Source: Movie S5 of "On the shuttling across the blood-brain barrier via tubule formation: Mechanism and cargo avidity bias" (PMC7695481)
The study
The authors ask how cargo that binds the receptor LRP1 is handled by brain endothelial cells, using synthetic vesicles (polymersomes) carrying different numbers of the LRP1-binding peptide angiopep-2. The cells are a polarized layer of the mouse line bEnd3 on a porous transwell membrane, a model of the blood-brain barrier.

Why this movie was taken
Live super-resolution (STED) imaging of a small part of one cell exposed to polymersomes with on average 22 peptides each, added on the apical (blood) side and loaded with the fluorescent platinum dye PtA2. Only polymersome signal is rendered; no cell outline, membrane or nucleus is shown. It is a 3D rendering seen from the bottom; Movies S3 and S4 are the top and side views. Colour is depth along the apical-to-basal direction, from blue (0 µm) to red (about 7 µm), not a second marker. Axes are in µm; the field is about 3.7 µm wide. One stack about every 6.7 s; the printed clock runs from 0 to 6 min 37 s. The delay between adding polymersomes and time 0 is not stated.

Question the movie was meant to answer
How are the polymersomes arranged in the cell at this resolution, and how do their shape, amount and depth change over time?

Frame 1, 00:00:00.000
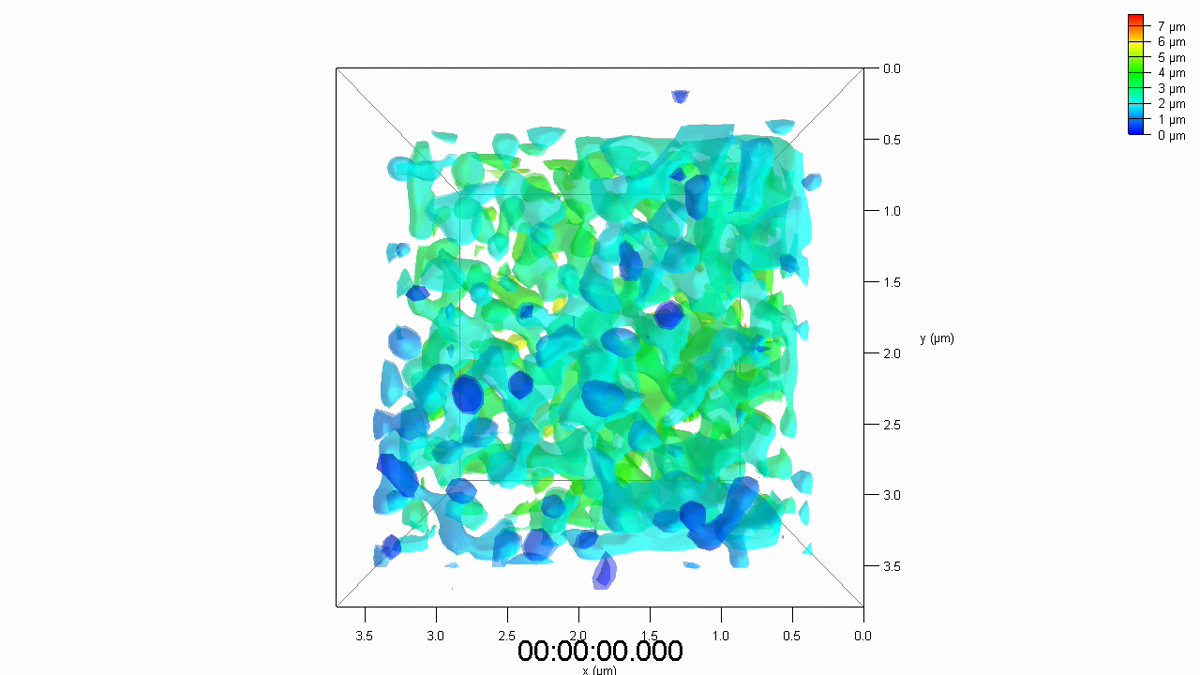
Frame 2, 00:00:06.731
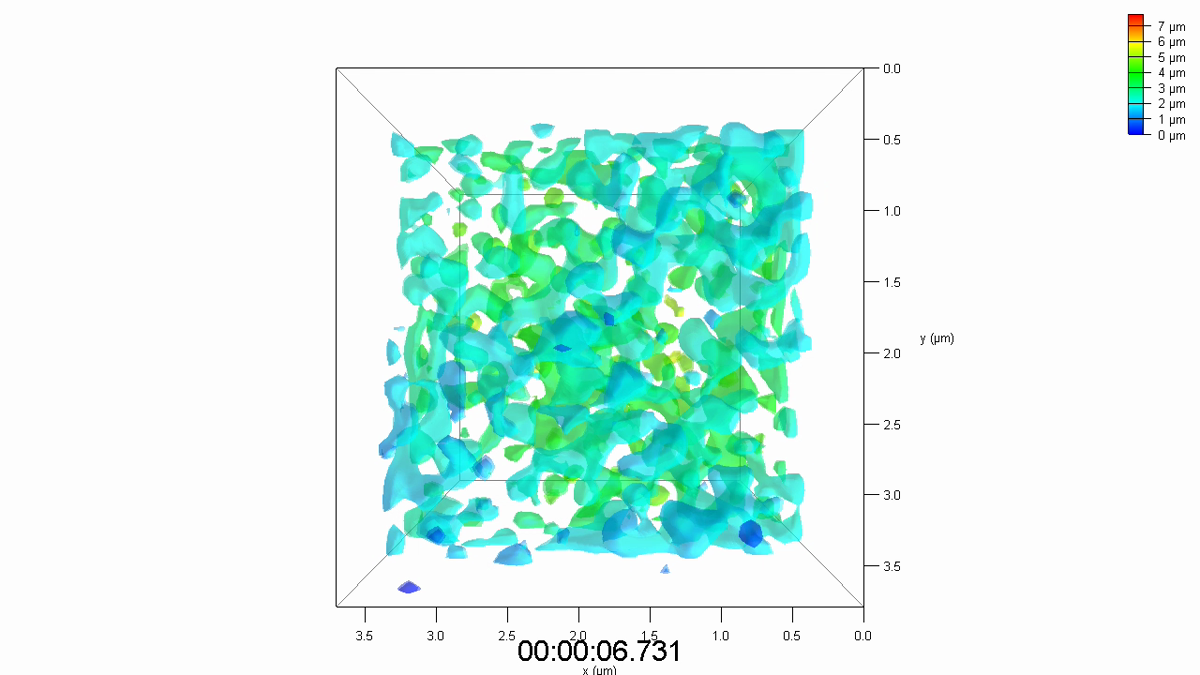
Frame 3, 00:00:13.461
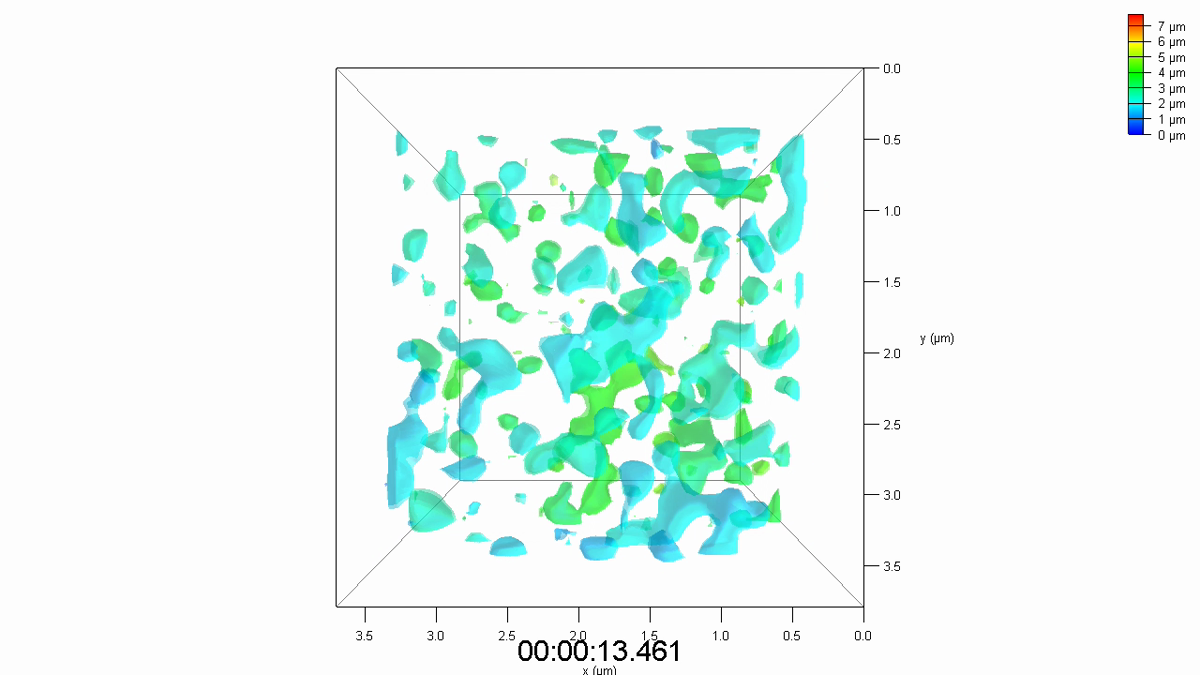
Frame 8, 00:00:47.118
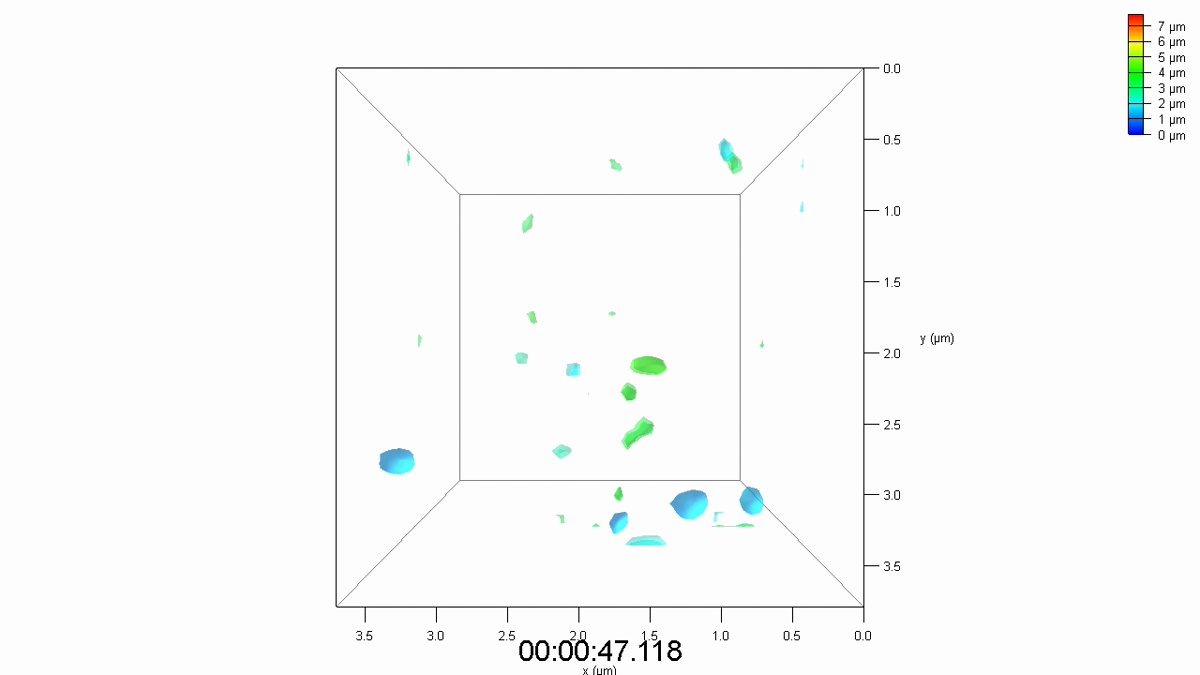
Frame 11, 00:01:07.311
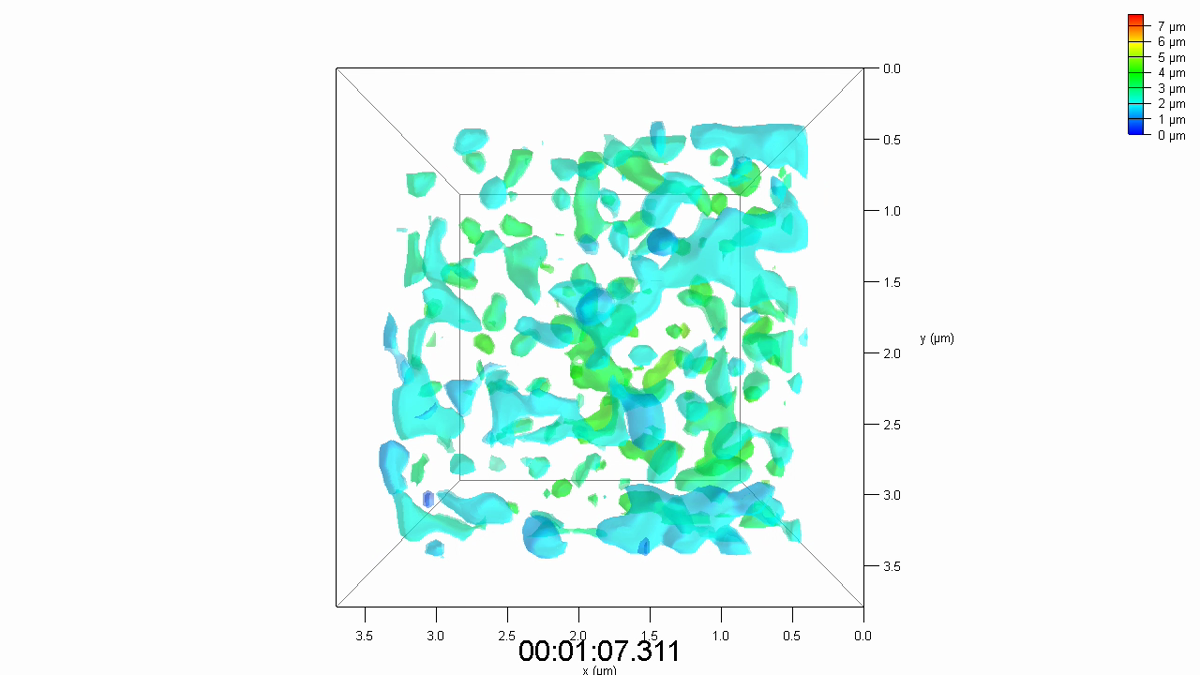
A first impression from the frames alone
Cargo shape seems to follow how much is visible, as in a thresholded random texture. Frames: whenever cargo is sparse (frames 8, 9, 22, 33) it appears as compact bodies. At middle amounts (4, 19, 31, 54, 56) it appears as rods, arches and Y shapes. When dense (1, 17, 43, 44, 52) it is a perforated mesh. This order recurs in both directions and at unrelated times, with similar widths near 0.2 µm. Established knowledge: lowering a threshold through any smoothed fluctuating signal gives the same order of peaks, rods, then connected network, with width set by the optics or filtering. Inference: much of the tubular look may come from where the threshold cuts a dim, blurred signal, while only the average distribution (two sheets, favoured places) reports cell organisation. The notes mention noise and merging by rendering, but not that shape may be predictable from amount alone. If so, this movie cannot by itself answer the arrangement question. Real tubules whose dim links fade would give a similar series, so this is a test to run, not a verdict.

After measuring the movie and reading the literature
Tubule-like shapes follow amount and rarely persist
In one super-resolution recording of one cell, whether the cargo looks like dots or a net is nearly predictable from how much signal is drawn, and in 58 of 59 successive stack pairs the pattern was at most weakly (correlation 0.1 or less) carried over after 6.7 seconds, so the rendering alone cannot show that most of the cargo sits in lasting tubules.

First, what could not be done. This is one recording of one cell, seen as rendered surfaces. Without raw intensities, unloaded or fixed controls and a tubule marker, the cause of the texture is untested.

The core observation holds. Over 60 of 60 stacks the share of signal in one connected piece and the number of holes rise with visible area (rho 0.94 and 0.97), with little difference between rising and falling phases. Two details fail: bodies are no more elongated at middle amounts, and apparent width grows severalfold.

I simulated smoothed random fields with the movie's depth and lateral profile and perspective, matched only in area. The best one approximates 15 sparse-to-middle stacks, but is slightly too long axially and its blur was hand-tuned. Simulated 1.2 um tubules differ in number and joining, less clearly in elongation when axially oriented. Random 0.3 um rods fit as well as noise or better. Shape therefore argues against a population made mostly of long tubules, and cannot tell short real clumps from noise.

Time adds a constraint. With the average map removed, lag-1 correlation is -0.021 in bottom and top views, no higher than distant pairs, and 58 of 59 successive pairs do not exceed 0.1. Simulated retention of 0.2 gives about +0.02, 0.1 gives about -0.02, and 0 gives -0.04: carry-over is weak, not proved zero. One pair, frames 8 to 9, correlates in all three views (0.16, 0.16, 0.21). The side view has a slow component that largely goes when its profiles are removed. Fifteen stationary bodies lasting five stacks would raise the signal; five would not (one run each). A single track such as Fig. 6C is thus neither supported nor excluded, and cargo moving between stacks escapes the test. One fixed structure merely fading or re-thresholded is disfavoured.

Seen, then: shape tied to amount, near-complete redrawing of pattern, and a lasting average distribution. Inferred: fast STED, an assumed signal-to-noise of 30 in deconvolution and roughly 0.2 um plane spacing favour a noise contribution; rapidly mixing cargo is a live rival.

The paper reads the same dots-to-network order as tubule growth, with no noise or persistence comparison in the passages read. Tubular transcytosis rests also on syndapin-2 evidence, which this does not touch. The nearest work I opened covers clusters in random fields and deconvolution artefacts in general; only their application to this recording is new. I score it as a useful caution, a new case of a known kind.

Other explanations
1. Real short clumps or rods (about 0.3 um) that move or reform within 6.7 s: about 0.3 as main source. 700 random rods fit all bottom metrics but width (p 0.02) and the side ratio (1.03 vs 1.00). Needs fast turnover; shape cannot separate it from noise. 
2. Mostly long (1 um or more) or stationary lasting tubules: about 0.1. Simulated 1.2 um tubules give 26 vs 41 bodies and largest share 0.39 vs 0.23, and aspect 2.26 vs about 1.7 for sparse stacks in an earlier run. But with axial orientation and smaller blur the aspect gap is small (1.81 vs 1.73, p 0.05). Persistence control: 15 stationary bodies lasting 5 stacks, planted in fresh noise, give lag-1 +0.011 and lag-1 minus lag-3-8 +0.029 (CI 0.007 to 0.057); 5 give -0.012 and +0.003 (CI -0.009 to 0.016); real -0.021 and -0.012 (CI -0.027 to 0.000) (one run each). So about 15 would be seen; five or fewer are NOT excluded. Cargo that travels between stacks defeats this test. 
3. One fixed structure under changing gain or threshold: about 0.03; retention above 0.2 is inconsistent in bottom and top views. 
4. Drift scrambling a fixed structure: about 0.05. Shifted correlation peaks 0.062 near vs 0.058 far, a slight excess; slow axial change is seen in the side view; non-rigid motion untested. 
5. Isolated random vesicles: 400 or 1500 fit worse, 5000 come close.

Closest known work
Nearest, opened: PMC7612853, cluster counts above a threshold in smoothed Gaussian fields are predictable (same mathematics; neuroimaging, no cargo). PMC6068180, opened: deconvolution can give 'realistic looking but incorrect image features', worse with noise; it also tests Huygens, but widefield, no transcytosis. PMC11178354, opened: noise amplification and mottling by deconvolution. PMC7695481, opened: the source; same data read as tubule growth. PMC8882007, opened in passages: syndapin-2 tubules about 500 nm x 2 um, independent of this movie. PMC7765129 and PMC12500928 found, not opened. What is left as new is only the application: amount-shape curves and a stack-to-stack persistence test on this one recording. Five searches found no such reappraisal; that is not proof of none.

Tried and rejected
One fixed field with sliding threshold. Rising/falling hysteresis. Noise fields with axial blur of 0.06 um, or of 0.2 um and above, fail the side view. Aspect ratio rising at middle amounts: not seen. Holes as real arches: mostly tiny mask holes. My own earlier wording that stack-to-stack memory was absent: withdrawn after a check (pair 8-9; five planted bodies would be missed).

